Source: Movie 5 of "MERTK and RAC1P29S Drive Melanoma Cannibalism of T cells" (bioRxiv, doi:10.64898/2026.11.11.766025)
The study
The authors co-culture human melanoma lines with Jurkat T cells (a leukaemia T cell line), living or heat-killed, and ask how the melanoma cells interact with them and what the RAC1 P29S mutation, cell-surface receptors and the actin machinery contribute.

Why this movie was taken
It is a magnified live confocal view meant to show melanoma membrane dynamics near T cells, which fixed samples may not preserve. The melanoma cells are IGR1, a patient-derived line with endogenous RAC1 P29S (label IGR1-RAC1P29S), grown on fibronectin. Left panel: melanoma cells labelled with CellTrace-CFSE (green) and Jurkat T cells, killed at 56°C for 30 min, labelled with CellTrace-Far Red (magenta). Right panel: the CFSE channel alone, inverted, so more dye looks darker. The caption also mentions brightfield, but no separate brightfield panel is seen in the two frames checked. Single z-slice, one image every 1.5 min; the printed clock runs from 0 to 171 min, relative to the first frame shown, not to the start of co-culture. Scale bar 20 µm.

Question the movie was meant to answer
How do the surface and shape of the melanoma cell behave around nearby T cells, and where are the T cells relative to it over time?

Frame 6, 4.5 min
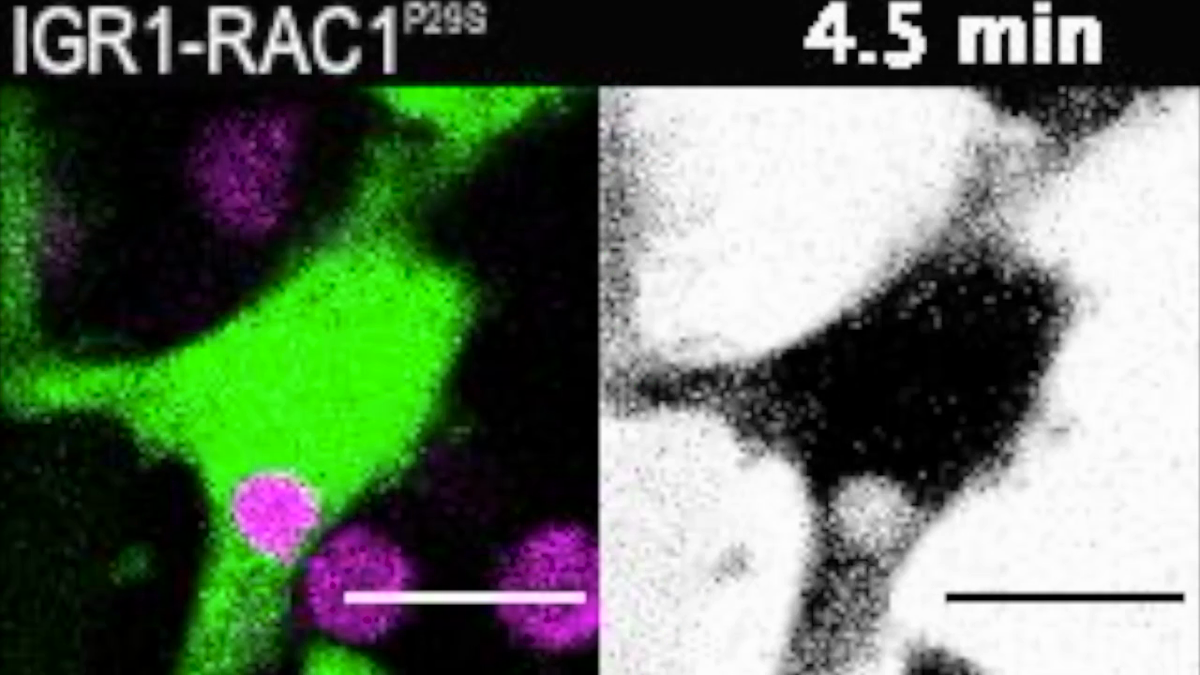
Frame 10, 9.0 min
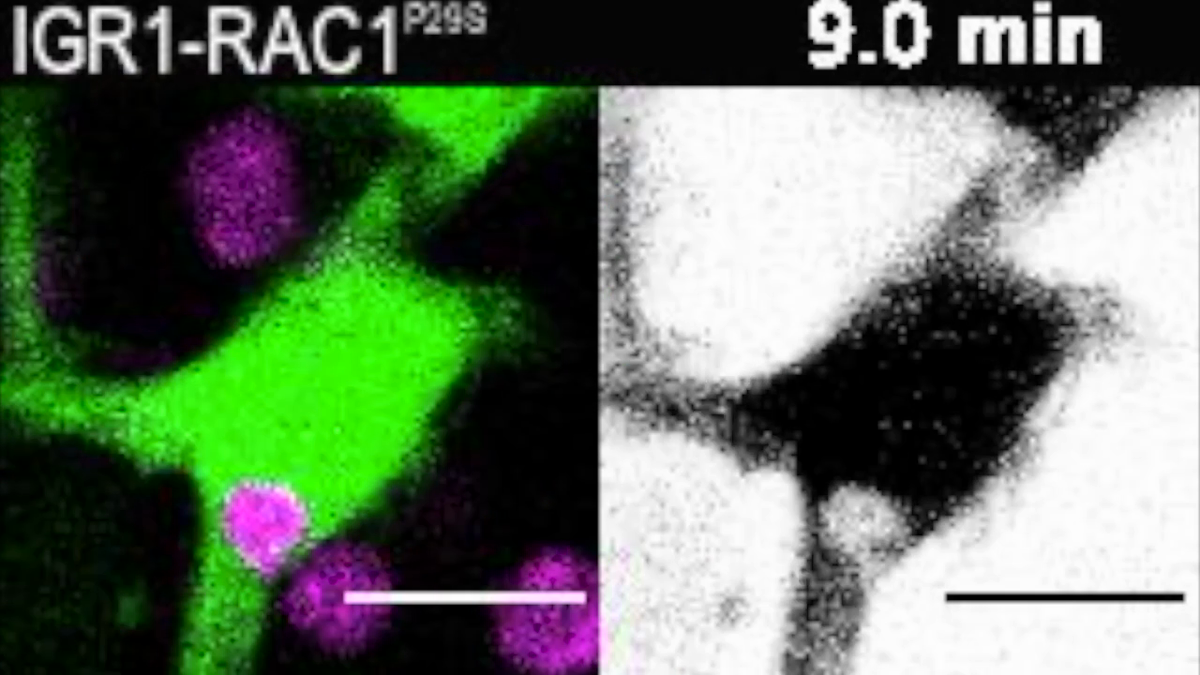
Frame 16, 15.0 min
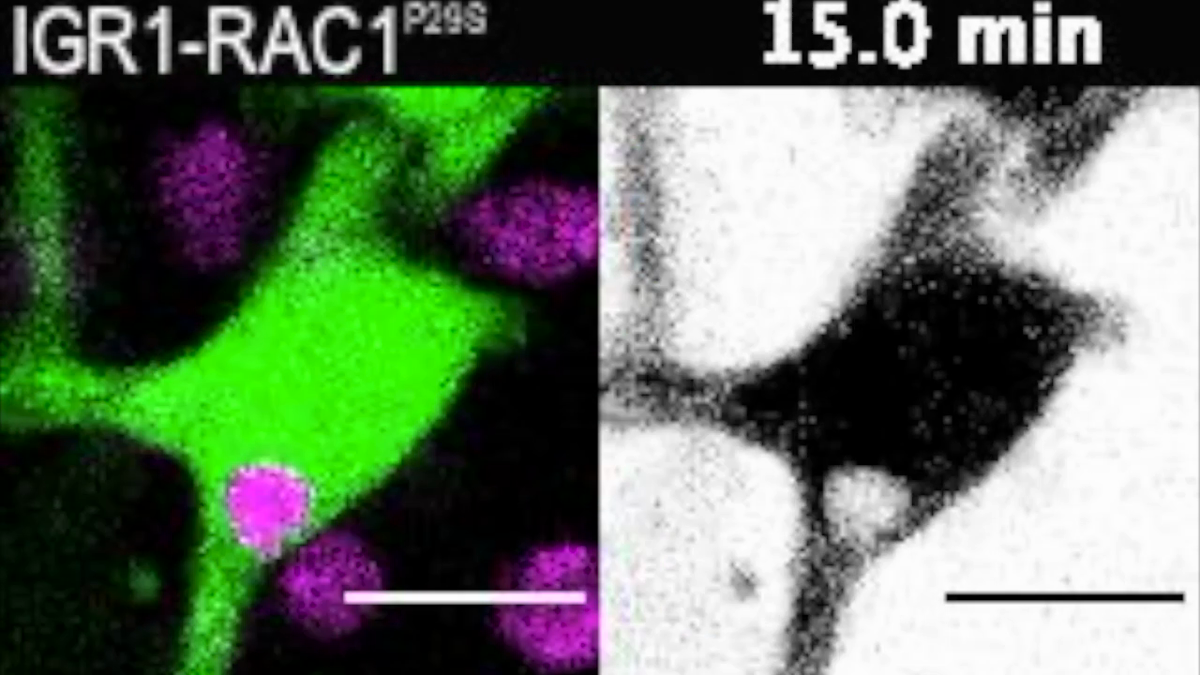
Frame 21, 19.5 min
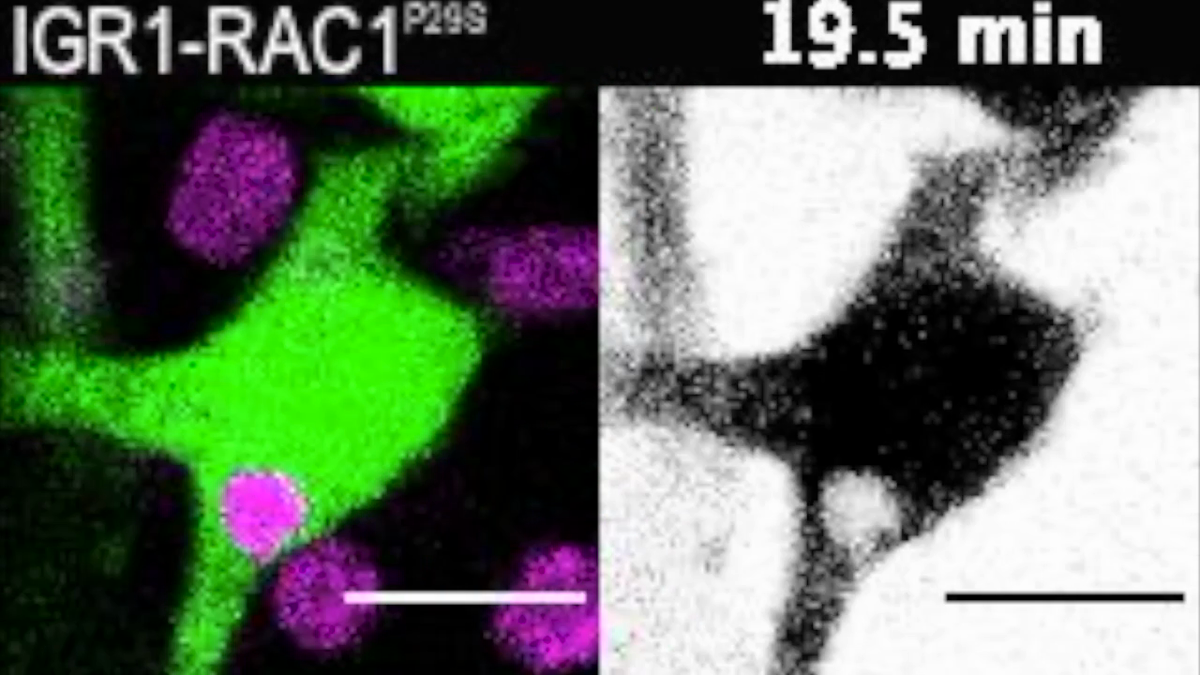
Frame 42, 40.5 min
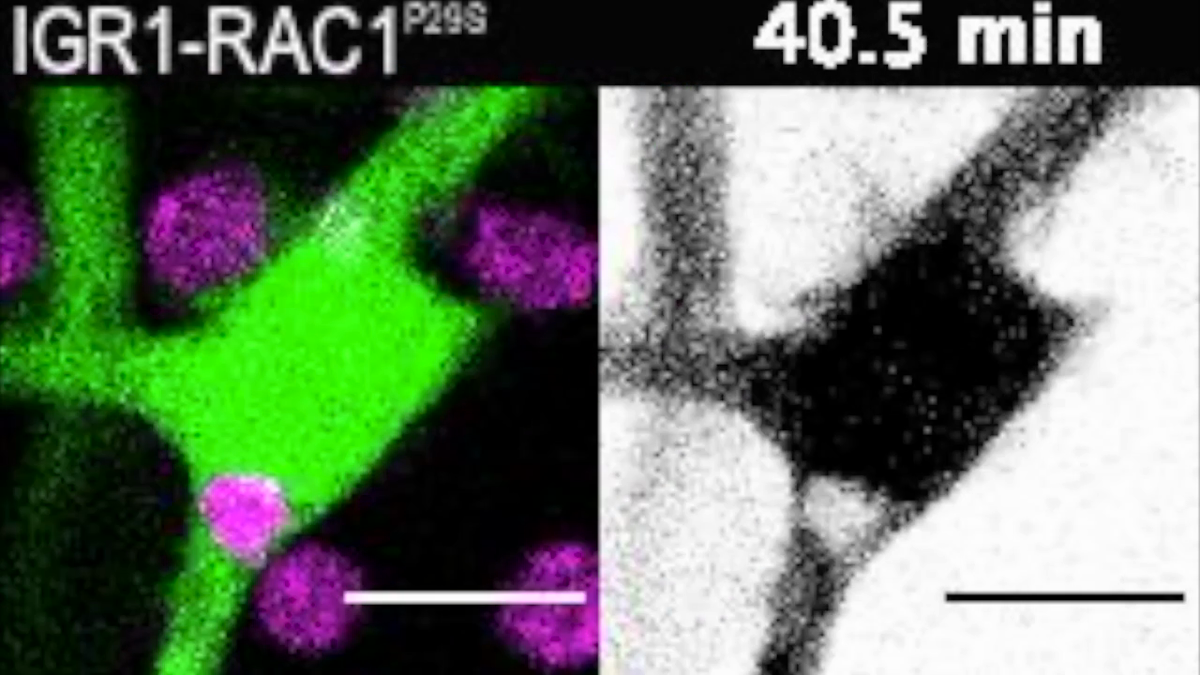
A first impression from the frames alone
A melanoma cell takes in a dead Jurkat cell through a complete thin CFSE ring, about 10 min after a first set of sheets failed on the same target. Seen: sheets reach the Jurkat cell at about 30-31.5 min and withdraw. New wisps flank it at 39-40.5 min, a thin closed ring surrounds it at 42 min, and it lies in a pocket inside the flank by 46.5-48 min. Established: heat-killed cells cannot invade, so cell-in-cell entry driven by the inner cell is excluded. A sheet that wraps its target is the geometry of phagocytosis. Inference: capture by a non-professional phagocyte may be a repeated-trial process in which success depends on the sheets meeting around the target, not on first contact. One slice cannot prove closure above and below.

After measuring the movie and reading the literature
Dead T cell ringed after an earlier touch
In one capture, a melanoma cell's thin sheets touch a dead T cell and leave the image plane, and about ten minutes later a thin ring of melanoma dye surrounds that T cell, which then lies in the melanoma cell's flank; the ring and capture are the event the authors already show.

What cannot be tested comes first: this is one target in one slice, so neither sealing nor sheet behaviour above and below it can be known.

A dead Jurkat cell sits above the flank of a RAC1-P29S melanoma cell. At 30-31.5 min brush-like sheets reach it, and by 33 min they have left the slice. Signal around the target, mostly neighbouring cell body at rest, rises to 225 degrees at 30 min and is back near 90 by 33 min. The rise is clear in only one image; at 31.5 min it is 135 degrees, close to values before the second episode. The target's own section shrinks more than tenfold and returns, while one nearby T cell stays steady. The target was probably moved in depth, by the sheets or by flow.

New wisps flank it at 39-40.5 min. At 42 and 43.5 min every angle carries signal above a threshold from quiet frames, which leave 240-295 degrees bare. At a stricter cut 40 and 90 degrees are open. Within 3-6 min the cell moves about 5 micrometres and lies in a pocket. The observation is confirmed, with a faint ring.

The interpretation holds in part. A heat-killed cell cannot push its way in, and a ring before the inward move fits a phagocytic cup. Against full enclosure, the outer rim stays faint, often below the ring threshold, until about 148 min, unlike a second T cell in the same melanoma cell. Calling the first contact a failed attempt is an inference: ruffling, a push and an aborted cup all remain.

The authors show the main event. Fig. 1K-K' is this same ring and pocket, and starts after the first contact. They describe veils that extend, retract and sometimes capture, and a cup that internalises within minutes. In what I read they do not report the earlier contact or attempts per capture.

Ring and pocket are followed for 1 of 3 T cells held in this cell. In Movie 8 one live Jurkat cell is cupped, held on a stalk and drawn in about 13 min later without release, which counts against a general retry. Movies 3 and 4 are too coarse.

Related cup formation is known: senescent tumour cells overtop prey with sheets and can fail, Muller glia wrap dying neurons, and zebrafish epithelia use cups and pushing arms. What remains new is one unreported contact before a published capture. Volume imaging that counts contacts per capture in P29S and wild-type cells would decide whether it matters.

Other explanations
(1) Ordinary ruffling, not a first attempt (about 45% for the 30-min event). For: the rise is clear in one image only, and wisps come and go elsewhere (right flank, 121-142 min). Against: wisps abut the target as it leaves the slice.
(2) A pushing contact (about 25%). For: target section nearly vanishes then; zebrafish epithelial arms push targets. Against: flow or rolling could do it; it also dims at 15 min with no obvious sheet.
(3) A real aborted cup (about 30%). For: same flank and target, about 10 min earlier. Against: never closed in the slice.
(4) Ring is a section through a cup still open above or below, or the target lies on or under the cell (about 30-40% for incomplete sealing at 42-48 min). For: faint outer rim to about 148 min. Against: the target stays held to the end.
(5) Focus drift: unlikely, on one steady neighbour.
(6) Dye bleed-through: unlikely, no ring on this target before 40 min.
(7) Entry driven by the inner cell: unlikely, the Jurkat cells are heat-killed.

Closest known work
Nearest: the source preprint (passages and Figs 1, S1, S2 opened), same event and same cup reading. What is left is the single earlier contact on that target.
PMC9632905 (opened, passages): senescent tumour cells overtop prey with F-actin-rich lamellar sheets; failed engulfments shown in PIK3C2B-knockout cells. Same: sheet wrapping by a cancer cell, and failures. Differs: senescent MCF-7; no retry on the same prey in the passages read.
PMC10820749 (opened, passages): Muller glia wrap dying cells, then retract inward. Differs: in vivo glia.
PMC13522565 (opened, passages): epithelial cups and pushing arms; supports the pushing rival.
PMC8085119 (opened, passages): embryonic-cell efferocytosis; no retry in the passages read.
PMC13079925 (search result only): hyperactive Rac drives cannibalism in the Drosophila ovary.
PMC10453162, PMC8325834 (search results only): melanoma and other cell lines engulf cells.

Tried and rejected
A whole-field focus shift for the 30-min wisps: rejected on one steady neighbour; the second reference was unusable. Noise-scaled ring thresholds called 0-35 deg of ring; set aside because the noise estimate includes the wisps, but they do count against a strong ring. Template match of Movie 5 in Movie 3: best 0.65, a different cell. Magenta brightness as an internalisation index (about 105 rising to 181): not relied on, possible clipping and segmentation slips. Upper-flank live T cells in Movie 8 as failed attempts: they stay in contact, so release cannot be scored.

